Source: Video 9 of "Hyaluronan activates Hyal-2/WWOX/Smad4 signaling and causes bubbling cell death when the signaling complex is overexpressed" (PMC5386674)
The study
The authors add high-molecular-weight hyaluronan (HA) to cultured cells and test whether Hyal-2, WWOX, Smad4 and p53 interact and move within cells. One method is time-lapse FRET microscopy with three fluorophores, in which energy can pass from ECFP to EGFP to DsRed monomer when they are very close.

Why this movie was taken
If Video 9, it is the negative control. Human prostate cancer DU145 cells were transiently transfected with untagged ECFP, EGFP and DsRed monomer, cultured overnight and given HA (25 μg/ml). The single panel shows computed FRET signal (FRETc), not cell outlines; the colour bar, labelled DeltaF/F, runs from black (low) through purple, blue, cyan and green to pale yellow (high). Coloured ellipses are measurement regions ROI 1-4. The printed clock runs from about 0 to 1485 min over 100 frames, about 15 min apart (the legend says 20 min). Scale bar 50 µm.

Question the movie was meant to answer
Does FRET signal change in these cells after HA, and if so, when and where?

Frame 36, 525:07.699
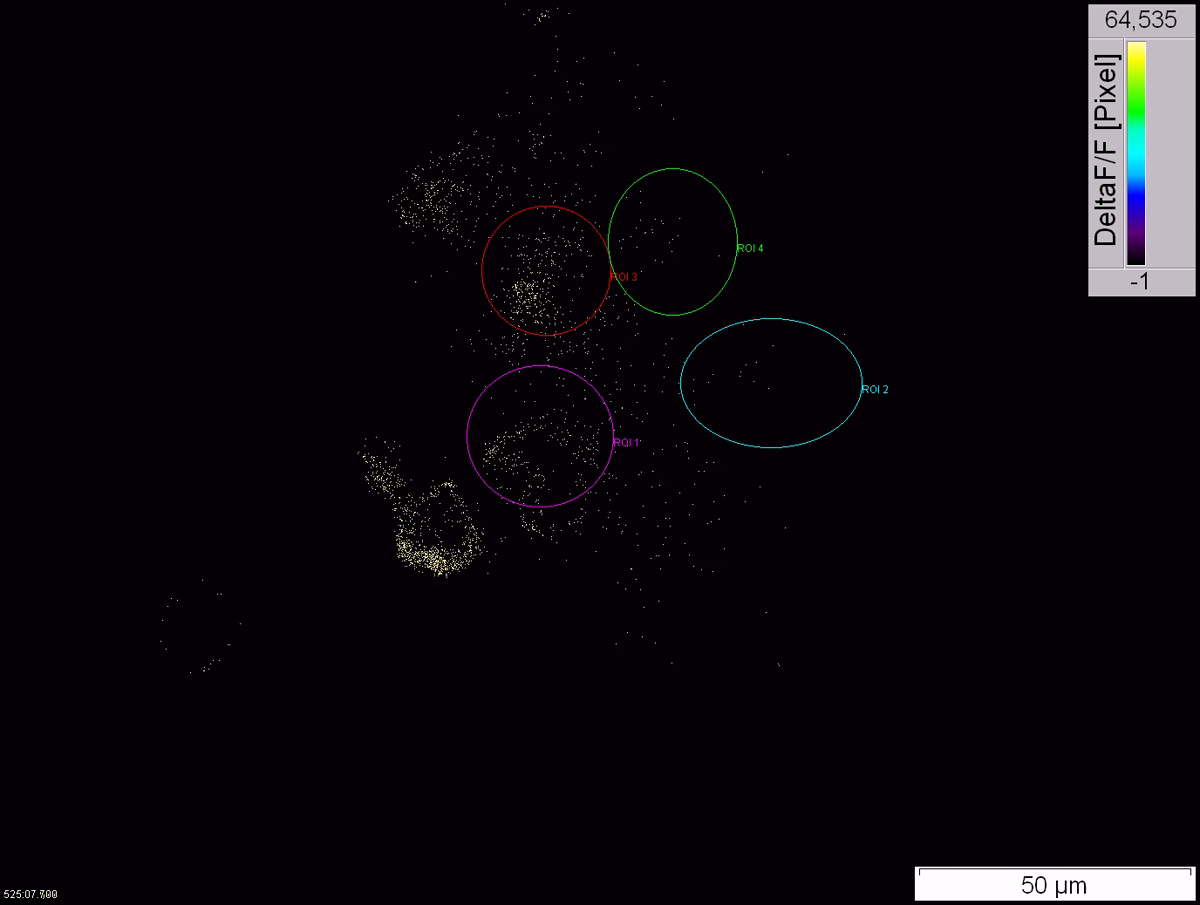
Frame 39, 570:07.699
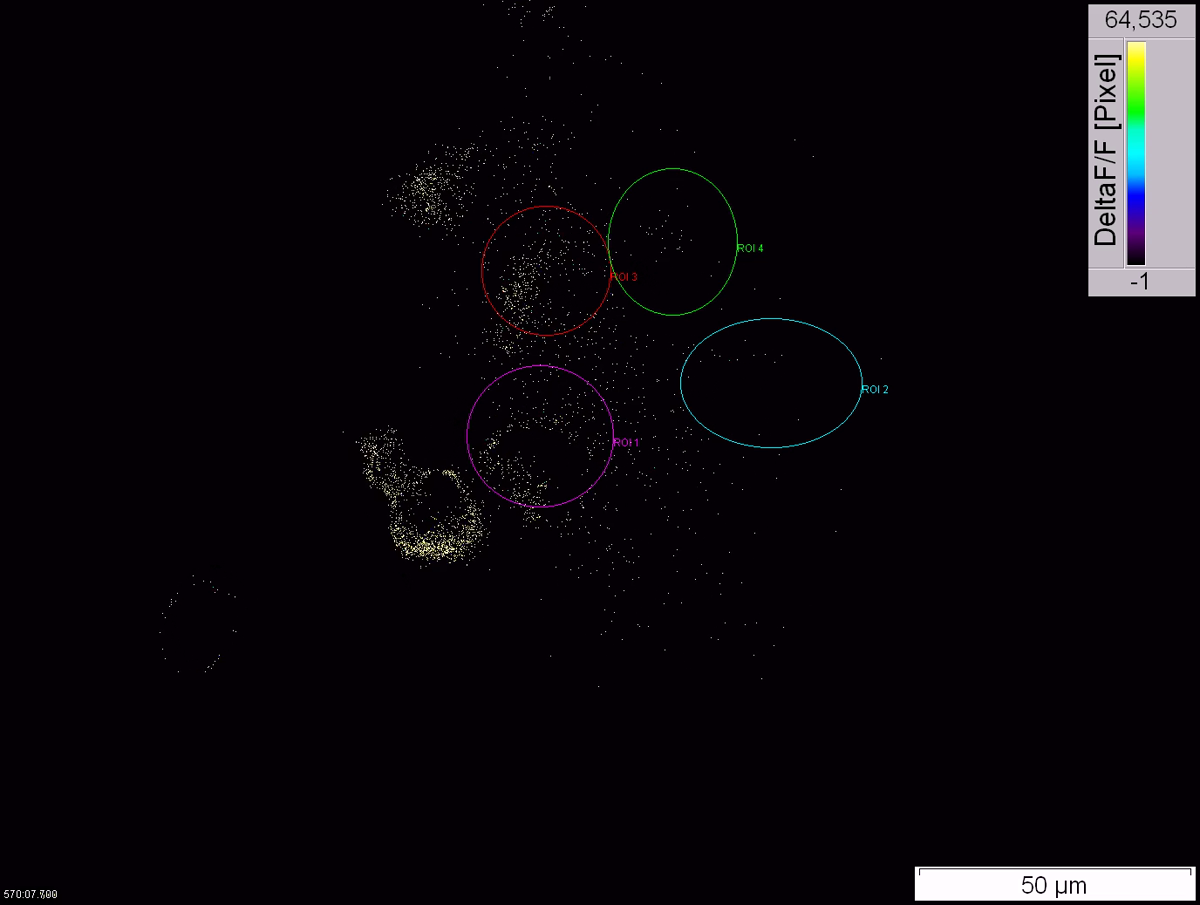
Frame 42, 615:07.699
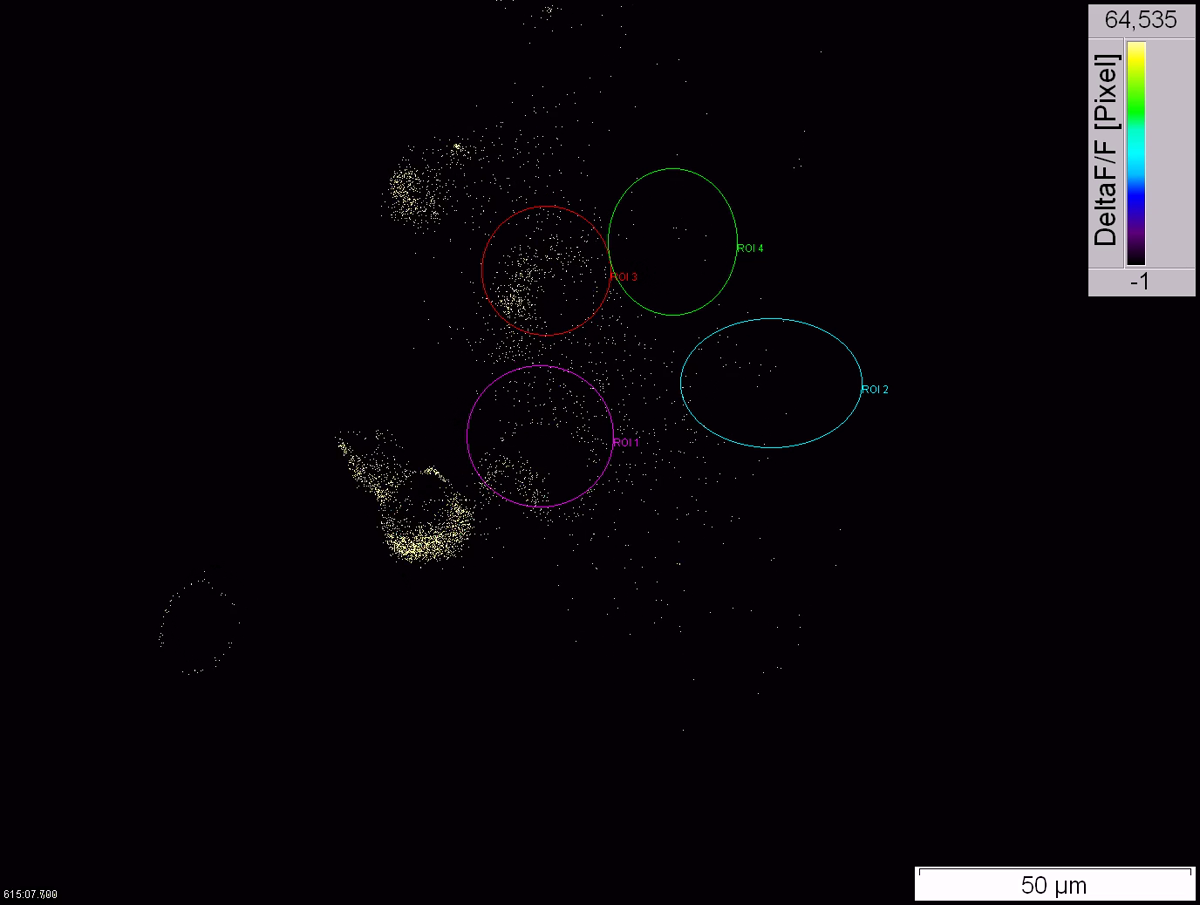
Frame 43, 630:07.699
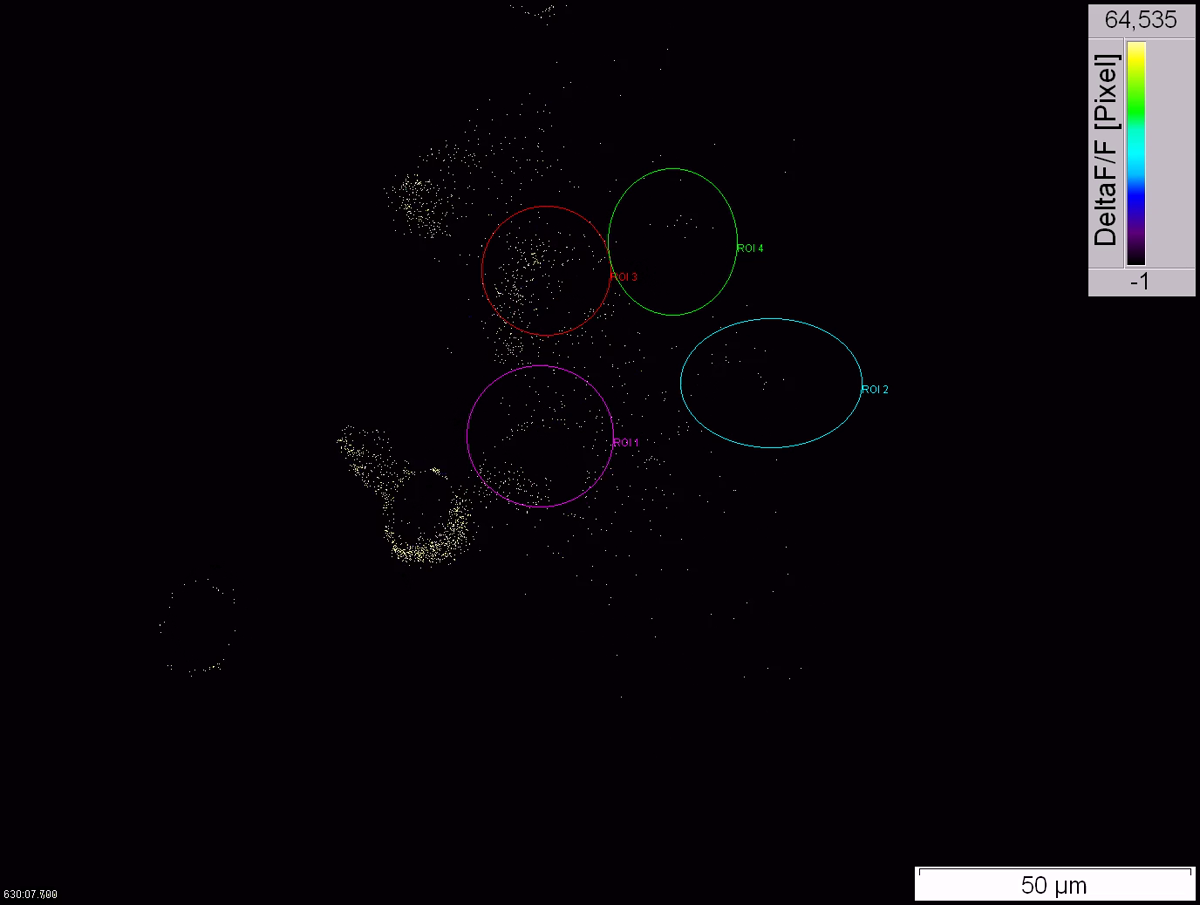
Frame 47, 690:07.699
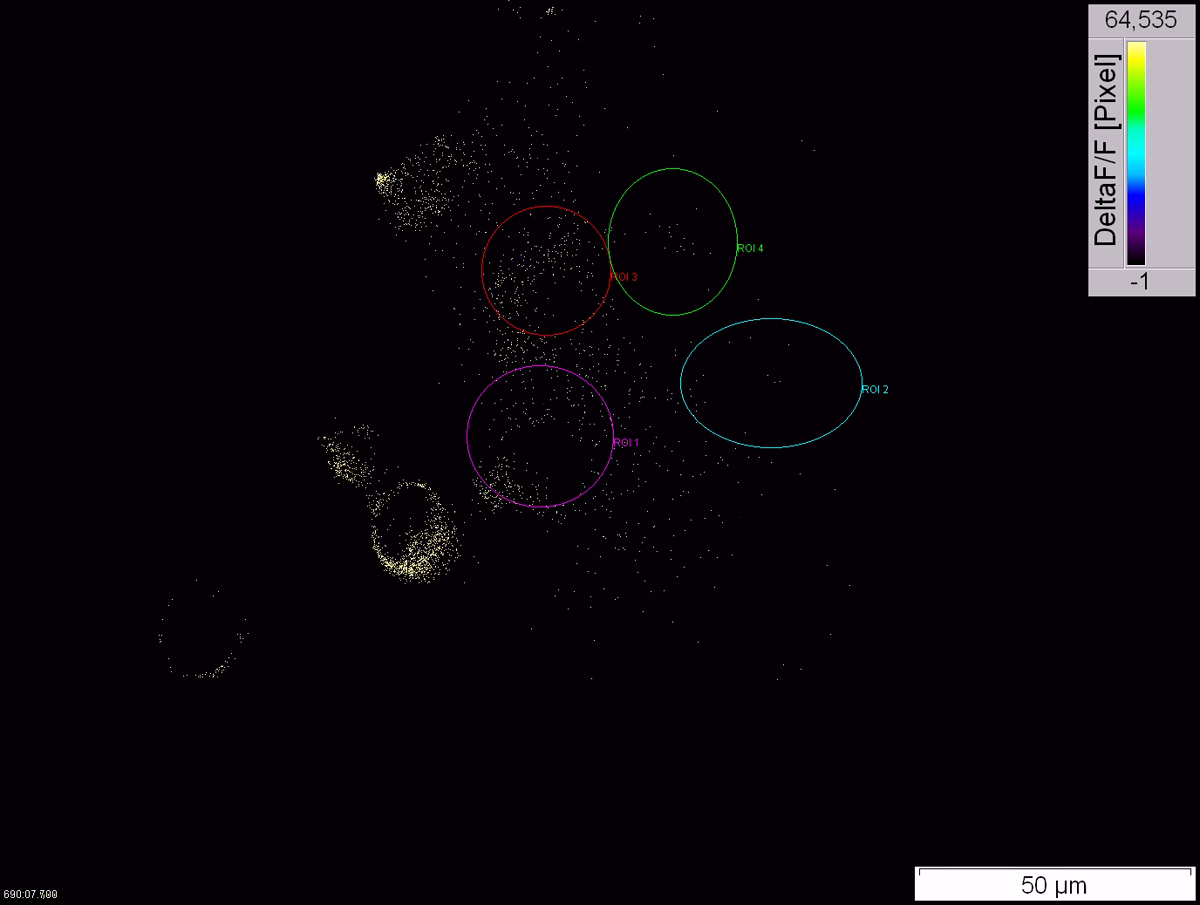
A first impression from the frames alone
Four cell areas exclude FRETc from nucleus-sized hollows, which is unexpected for freely diffusing fluorophores. Seen: the round cell, wedge, ROI 1 and ROI 3 each arrange FRETc as a rim or arc around a dark area roughly 8-12 µm across at some stage. Known: free ECFP, EGFP and DsRed monomer are small enough to enter nuclei, so a nucleus should not appear empty. Inference: either the hollows are vacuoles or thin regions, or DeltaF/F hides a nucleus that was already bright at the start, or the proteins are cytoplasm-restricted fusions. The last option would suit Video 10 (IκBα/ERK/WWOX) better than the untagged control. This bears on both the biology and the identity of the movie.

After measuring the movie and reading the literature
Dark holes in a FRET movie mislead
Dark holes appear in the computed energy-transfer signal of three of four named cell areas, but this map alone cannot show that proteins are missing there, and in one sister movie a similar hole remains where a cell seen at the start is no longer visible.

The deciding tests are missing: no raw channels, nuclear dye or bright field exist for this field, and the FRETc formula is not given. The cause of the hollows is therefore untested.

Free EGFP equilibrates across the nuclear envelope within about five minutes, so empty nuclei would be odd in cells making untagged fluorescent proteins. Are they empty?

Three of the four named areas do show hollows. The round cell is filled at frames 28-35 and opens by 38. Its hole is about 8 µm wide to frame 54, shrinks to 4 µm, and is undetected at 96-100, though detection depends on threshold. ROI 1 holds a void about 10 µm across, 0.05% lit against 3.1% in the rim; ROI 3 is an open arc, 0.00% against 3.5%. Chance cannot explain the two ROIs. The wedge shows no enclosed hole, a weak negative. A thin lower-left outline is hollow from the first frames.

The movie's identity is close to settled. It has four ROIs, as Fig. 7G's n = 4; s011 has three, as Fig. 7I's n = 3. ROI signal dips at 0.5 h, peaks at 7.5 and 8.5 h, then falls, as Fig. 7G does by eye. So this is almost certainly Video 9, the untagged control. Rims also appear in four of four other FRETc movies seen, so they do not mark cytoplasmic fusions.

One sister-movie hole could be checked against bright field. In Video 5 it stays in place in all windows of frames 8-95. A cell lies there at frame 1 and none is visible at frame 67. A hole in this display need not mark a nucleus. But this is one hole of one tested. It was already dim at frame 1, and an out-of-focus object is not excluded.

That reading is not proven here. ROI 1 and ROI 3 sites were lit at frames 4-35, the round-cell hole moves, and neither ROI hollow is darker than its surroundings on every side. Cell movement or thinning could explain the ROI arcs; a shrinking vacuole or bubble could explain the round cell. Nuclear exclusion is less likely, since that hole closes.

The paper does not describe the hollows. The nearest paper opened, the same group's method article, does not discuss them in the passages read. My judgement, at about 55% for the ROIs and 40% for the round cell, is a processing or display effect. What remains is a caution against reading protein location from these maps.

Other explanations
1. Real shrinking vacuole or bubble, or an unlabelled body in or under the round cell: about 35% for that one cell. For: sudden opening, 8 to 4 µm, closed by 96-100. Against: in UV/cold-shocked COS7 cells free EGFP entered the nuclear bubble (PMC4480731); no bright field to test here.
2. Cells thinning, moving or rounding so that signal leaves the ROI sites: about 25-30% for ROI 1 and ROI 3. For: both sites were lit early and dimmed later; ROI 3 is open on one side. Against: ROI 1 stays enclosed on most sides.
3. Nuclei lacking the proteins: about 10%. For: size; in Video 2 some arcs lie beside a smooth round cell body. Against: free EGFP equilibrates across the nuclear envelope in about 5 min (PMC2843706); the round-cell hole closes.
4. Movie is really Video 10: under 2%. Against: 4 ROIs here and n = 4 in Fig. 7G; 3 ROIs in s011 and n = 3 in Fig. 7I; time course resembles 7G, not 7I. But n = 4 also fits 7C and 7F, whose curves differ.
5. Chance gaps: excluded for ROI 3 (5 lit of 36,735 pixel-frames) and ROI 1 (46 of 20,535).
Nuclei full of fluorophore but over-corrected to zero is one form of the best explanation and is untested.

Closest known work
Nearest: PMC5864757 (opened, passages): same group's tri-molecular FRET method; FRETc background- and spectrally corrected by microscope software; empty-vector controls said to show no emission. No hollows in passages read; its figures and supplement not viewed.
PMC4811573 (opened, passages): three-way FRET, free CFP, YFP, RFP in COS7; apparent FRET near zero; an earlier algorithm truncated negative values and degraded images. Related control and numerical problem, different algorithm.
PMC2843706 (opened, passages): free EGFP equilibrates with the nucleus in about 5 min; not FRET.
PMC4480731 (opened, passages): nuclear bubbles after UV/cold shock; EGFP enters them; different trigger and cells.
PMC5386674 (opened): source.
Left as new: only the description of the hollows in this control and of one persistent hole in Video 5; no new biology.

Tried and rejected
Circle fitting latched on to ROI outlines; replaced by outline masking, hole filling and ring profiles. Hole filling missed the sparse lower-left ring and some round-cell windows, so its negatives are weak. A fixed baseline ghost was considered for all hollows and rejected for the moving round cell; for ROI 1 and ROI 3 it is unproven because those sites were lit at frames 4-35. I had claimed that the ROI 1 void is darker than the haze; this holds only on some sides and is withdrawn as evidence of over-correction. The Video 5 hole's surroundings include bright cell signal (19-27%), so that contrast does not measure haze. Searches on FRET correction artefacts found no direct match.

